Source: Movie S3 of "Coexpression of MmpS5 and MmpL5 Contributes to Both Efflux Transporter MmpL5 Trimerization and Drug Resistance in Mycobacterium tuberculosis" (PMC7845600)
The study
The authors tag MmpL5, an inner membrane drug efflux transporter of Mycobacterium tuberculosis, with GFP, express it in Mycobacterium bovis BCG, and film it by TIRF microscopy to ask what its partner, the membrane fusion protein MmpS5, does to its behaviour in the membrane.

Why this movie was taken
The main movies use BCG strain NNB001, which lacks its own mmpS5, mmpL5 and the neighbouring gene BCG_0727, a MarR-like regulator that lowers mmpS5-mmpL5 expression. This movie uses strain YKN80, in which BCG_0727 is present, with MmpL5-GFP and MmpS5 both expressed. The text does not spell out the full genotype or the plasmid used for this movie. Single greyscale panel, 75 by 52 pixels; the bright signal is MmpL5-GFP fluorescence on the inner membrane. Live cells on a poly-L-lysine-coated coverslip. 30 frames per second (about 33 ms per frame), 200 frames, no clock printed. White scale bar 1 µm.

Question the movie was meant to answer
How do MmpL5-GFP foci behave over time in the membrane when MmpS5 and the regulator gene are both present?

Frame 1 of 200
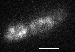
MmpL5 is a transporter of the RND superfamily, embedded in the mycobacterial inner membrane. From other work, it uses the proton gradient to export siderophores and drugs such as bedaquiline, and it needs MmpS5, a membrane-anchored partner that reaches into the periplasm. MmpS5 may help link the pump to the outer envelope, though how the complex assembles is less settled. In this BCG strain the MarR-like regulator gene is also present, and it could limit any copies of the pair under its control. The experiment asks whether MmpL5-GFP wanders in the membrane or is held in place, since a free protein should drift between frames while one tethered to a larger assembly should stay put.

At the start, MmpL5-GFP is spread unevenly along about 3 µm of rod-shaped membrane. Two dense patches sit in one end segment, the stronger one beside a dim gap, and weaker clusters lie beyond it. That gap could be a division site, a boundary between two cells or simply membrane with little MmpL5. The fading at the far end may mean fewer transporters, or membrane lifting out of the thin TIRF field. The patches are probably groups of molecules, but a single 33 ms exposure cannot show whether they move.

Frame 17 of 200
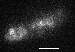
MmpL5 keeps to the same clusters over about half a second while their brightness changes. The patch nearest the cell end keeps its place within about 0.1 µm. The patch beside the gap dims slightly from about frame 11 and is clearly weaker and more diffuse at frame 17. Just beyond the gap, a compact focus is bright from frames 4 to 8, nearly lost at 11, back at the same place at 15 and weak again at 17.

In Bacillus subtilis, the mobile molecules of a transporter with 12 membrane helices diffuse at about 0.4 µm²/s, while more than half are almost immobile [PMC6120080]. Molecules that mobile would spread over nearly 1 µm here, so these compact clusters suggest that some MmpL5 is confined, perhaps in complexes with MmpS5, or that molecules exchange at favoured sites. A focus that vanishes and returns in place could also reflect GFP blinking or a change of depth in the TIRF field, and it does not look like a cluster travelling away. The dim gap persists, so it is probably a real feature such as a septum or cell boundary.

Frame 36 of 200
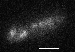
MmpL5 beside the gap brightens and fades at one site: its patch is weak from frames 17 to 25, sharpens at 26 to 28, nearly disappears at 29 to 32, shows a small cluster at 33 and is a full patch again from 34 to 36. Bleaching alone cannot produce such recoveries. Transporters may be entering and leaving a favoured membrane region, or the signal may change through GFP blinking or small shifts in depth within the TIRF field. The bright spots lie up to about 0.2 µm apart, so they need not be the same group of molecules.

The patch near the cell end stays within about 0.1 µm and keeps roughly the same brightness, with only a slight loss of contrast around frames 26 to 30, so it still behaves as a retained cluster. Beyond the gap, single exposures look diffuse, but averaged over the interval MmpL5 keeps a chain of weak clusters 0.3 to 0.4 µm apart, none of which can be seen to travel. Whether MmpS5 causes the confinement cannot be told here.

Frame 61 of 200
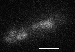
MmpL5 near the cell end loses about a third of its signal within two frames, between 36 and 38, while the patch beside the gap and the band beyond it barely change. The remaining patch keeps its place within about 0.1 µm to frame 61, fading slowly. A sudden local loss could be several GFP molecules bleaching or blinking off, transporters leaving that site, or the membrane there lifting slightly out of the TIRF field.

The patch beside the gap flickers, weak at frames 43, 44 and 53 and strong at 49, 54, 57 and 60, always within 0.1 to 0.2 µm of one place, so that site retains or regains MmpL5. Beyond the gap, the brightest spot changes from a middle cluster at frame 49 to one about 0.3 µm further along at 61. Both clusters stay in place and take turns as the brighter one, while the centre of the whole band moves less than 0.1 µm, so this is not bulk movement of transporters. The gap stays dim and no focus visibly crosses it, consistent with a boundary but not proof of one.

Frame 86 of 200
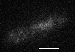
MmpL5 beside the gap loses about half its signal between frames 60 and 62, while the main band beyond the gap is almost unchanged. The site does not go silent: it brightens around frame 76 and flashes as a compact cluster at 82, lasting about one frame, within about 0.1 to 0.2 µm of its earlier position. The patch near the cell end drops by about a third near frame 75 but also stays where it was. Fast flashes at a fixed place fit GFP blinking or brief changes in TIRF depth at least as well as transporters assembling and dispersing in 33 to 70 ms.

The end segment therefore finishes with about half its frame 60 signal, while the band keeps about three quarters of its own. Bleaching probably contributes to both, and the extra loss may come from membrane lifting, transporters leaving the thin illuminated layer or uneven illumination. Beyond the gap, MmpL5 keeps the same clusters and the same length of about 1 µm, without net spreading. The faint signal in the gap at frame 86 is no brighter than before and could be blur from both sides, so it says little about a septum.

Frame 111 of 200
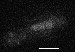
MmpL5 is now brighter beyond the gap than in the end segment, but the two segments fade slowly together, so there is no sign of transporters moving from one to the other in this interval. The band beyond the gap keeps its length of about 1 µm, and its centre stays within about 0.05 µm. Its clusters are clearest at frame 109, spaced 0.3 to 0.4 µm apart, and changes in which one looks brightest account for its shifting appearance. It behaves as a row of retained clusters within a more even background, although single frames are too noisy to show exchange of individual molecules.

In the end segment, the site beside the gap switches back on: MmpL5 appears there at frame 107, forms a clear focus at 108, weakens at 109, is bright again at 110 and is faint at 111. It lies within about 0.1 µm of the earlier patch. Repeated returns to one place favour a retained complex or a favoured docking site, with GFP blinking or depth changes making it come and go. The patch near the cell end remains, though weak. The gap stays dim with faint signal in it.

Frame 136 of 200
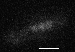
MmpL5 beside the gap in the end segment goes dark. Its cluster is visible at frame 115 and again at 118 and 119, weakens at 120 and is gone at 121, after which the site stays at the level of the faint signal around it through frame 136, 0.5 s later. The transporters may have left, or their GFP may have bleached or entered a dark state, or that membrane may have moved out of the TIRF field. The patch near the cell end holds nearly the same brightness and position through the same frames, which argues against the whole end segment lifting away at frame 121.

Beyond the gap, MmpL5 keeps its chain of clusters within about 1 µm, and the centre of the band moves no more than about 0.05 µm. The middle cluster brightens for about one frame at 119 and 130, and less strongly at 135 and 136, while the band as a whole fades. These brief rises do not require transporters to move around the rod, since blinking, depth changes and photon noise could produce them. The faint signal in the gap does not increase, and I cannot follow any MmpL5 across it.

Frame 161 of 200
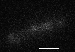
MmpL5 in the middle of the band flares briefly and then fades: this cluster is about half again as bright at frames 151 and 152, falls back by 153, and from frame 160 has only about 60% of its frame 136 to 150 signal. Its neighbour nearer the gap changes little over the loss at 160, so this is a local loss rather than a cell-wide dimming. A few GFP molecules bleaching or going dark would explain it, as would transporters leaving that site. The band's centre stays within about 0.1 µm and its length near 1 µm, so MmpL5 does not sweep to the far half and back.

In the end segment, MmpL5 keeps its patch near the cell end within about 0.1 µm and with little change in brightness for this 0.8 s. That is far longer than free diffusion would hold a group together, so the molecules are probably retained there, or exchange at a favoured site shaped by the cell pole. The site beside the gap stays dark apart from a faint rise near frame 160. Weak signal still spans the gap, with no traceable crossing.

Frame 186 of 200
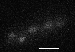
MmpL5 forms a sharp focus in the end segment, on the gap-facing side toward one flank, and it stays put. The site is dark through frame 168, faint at 169, compact at 170 and brightest at 171, then remains on through 186 with some flicker. It keeps its position within about 0.05 µm for 0.57 s and lies within about 0.1 µm of the cluster that went dark at frame 121. Molecules diffusing at the 0.4 µm²/s measured for mobile transporters in Bacillus subtilis [PMC6120080] would spread over nearly 1 µm in that time, so these transporters are probably held in an assembly, perhaps with MmpS5.

The focus appears in about 70 ms with no approaching molecules in view. MmpL5 could have arrived from nearby membrane or from outside the TIRF field, or transporters already there could have become visible as GFP left a dark state. The patch near the cell end persists. Beyond the gap, MmpL5 stays in its chain of clusters without a matching rise, so a tilt of the whole cell is an unlikely cause, though a local change in depth could contribute.

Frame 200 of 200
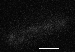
MmpL5 in the end segment switches on and off at one fixed site. The focus is weak at frame 188, bright at 189, weak at 190, nearly lost at 192 and 193, bright again from 194 to 196 and at 198, and almost gone at 200. Whenever it is bright between frames 170 and 198, nearly 1 s, it sits within about 0.05 µm of the same place, which favours retained transporters over free wandering. Recovery within a single 33 ms frame is quick for an assembly to rebuild. GFP can enter a dark state and return [PMC4169462], so blinking of a few labelled molecules is a likely cause, with local depth changes as an alternative. The patch near the cell end stays weak at 194 when the focus returns, so a focus change shared by the whole cell is unlikely.

Beyond the gap, MmpL5 fades while keeping its clusters in place. Overall, the movie shows MmpL5 held at a few sites whose brightness flickers and declines, within a more even background that may contain mobile molecules. With no strain lacking MmpS5 or the regulator in view, neither can be credited with that retention from this movie alone.

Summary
MmpL5 is an inner membrane pump of the RND superfamily that, from other work, exports siderophores and drugs with its partner MmpS5. Here MmpL5-GFP occupies about 3 µm of membrane, divided by a dim gap. It sits in a few clusters that keep their places relative to one another for the whole 6.7 s, within a more even background. What changes is mainly their brightness.

The end segment has two patches about 0.5 µm apart. The one near the cell end loses signal abruptly around frames 36 to 38 and again near 75, but stays in place to the end. The one beside the gap flickers, halves between frames 60 and 62, flashes at 82 and at 108 to 110, goes dark at 121, and returns as a sharp, blinking focus from 169 to 198 (5.6 to 6.6 s). Beyond the gap, clusters 0.3 to 0.4 µm apart form a band about 1 µm long whose centre moves by less than 0.1 µm.

Total signal falls by about 80%, probably mostly through bleaching. The whole pattern also drifts sideways by about 0.2 µm, so the cell probably moved or rolled slightly.

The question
With MmpS5 and the regulator gene present, MmpL5-GFP foci mostly stay put: they flicker, fade and return at the same sites, and none travels a visible path. Frames 169 to 198 show this best, with the patch near the cell end as a second case. The apparent crowding and spreading of the band comes from fixed clusters taking turns as the brightest, plus noise.

The companion movies fit a role for MmpS5, with one cell each. Cluster patterns 3 s apart, in 0.1 s averages corrected for drift, correlate at 0.69 here, 0.58 in the NNB001 cell with MmpS5 and 0.36 in the one without it. The movie without MmpS5 is also noisier, so only part of its difference need be mobility, and this one-cell comparison shows no clear effect of the regulator. Later structural work proposes that the MmpL5-MmpS5 trimer spans the envelope and should be nearly stationary, citing this same study for limited diffusion [PMC12346298]. Another structure suggests its periplasmic tube is too short to cross the whole wall [PMC12501195]. Single molecules cannot be tracked here, so a mobile background population remains possible.

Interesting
1. MmpL5 switches on abruptly at frame 169, at the site that went dark at 121, and recovers from dark periods within 33 ms. One explanation is a small complex, perhaps a trimer, whose few GFP molecules blink; arrival of a new complex at a docking site is another. Confidence is high for the fixed position and low for the cause. A dye label that does not photoswitch, with bleaching-step counts at this focus, would separate these.

2. The end segment dims faster than the band until about frame 90, partly in sudden local drops, and then the two fade together until about frame 150. Membrane lifting, uneven illumination, clustered bleaching or loss of transporters could explain it. Confidence is high for the unequal dimming and low for its cause. A uniform membrane dye imaged alongside would help.

3. MmpL5 stays sparse at the gap, where faint signal is present from the start and declines with the whole cell, so it never fills in. It could be a septum, a junction between two cells, or membrane with little MmpL5. Confidence is moderate that the gap is real. A septal marker, and bleaching one segment then watching for recovery, would show whether the membrane is continuous.

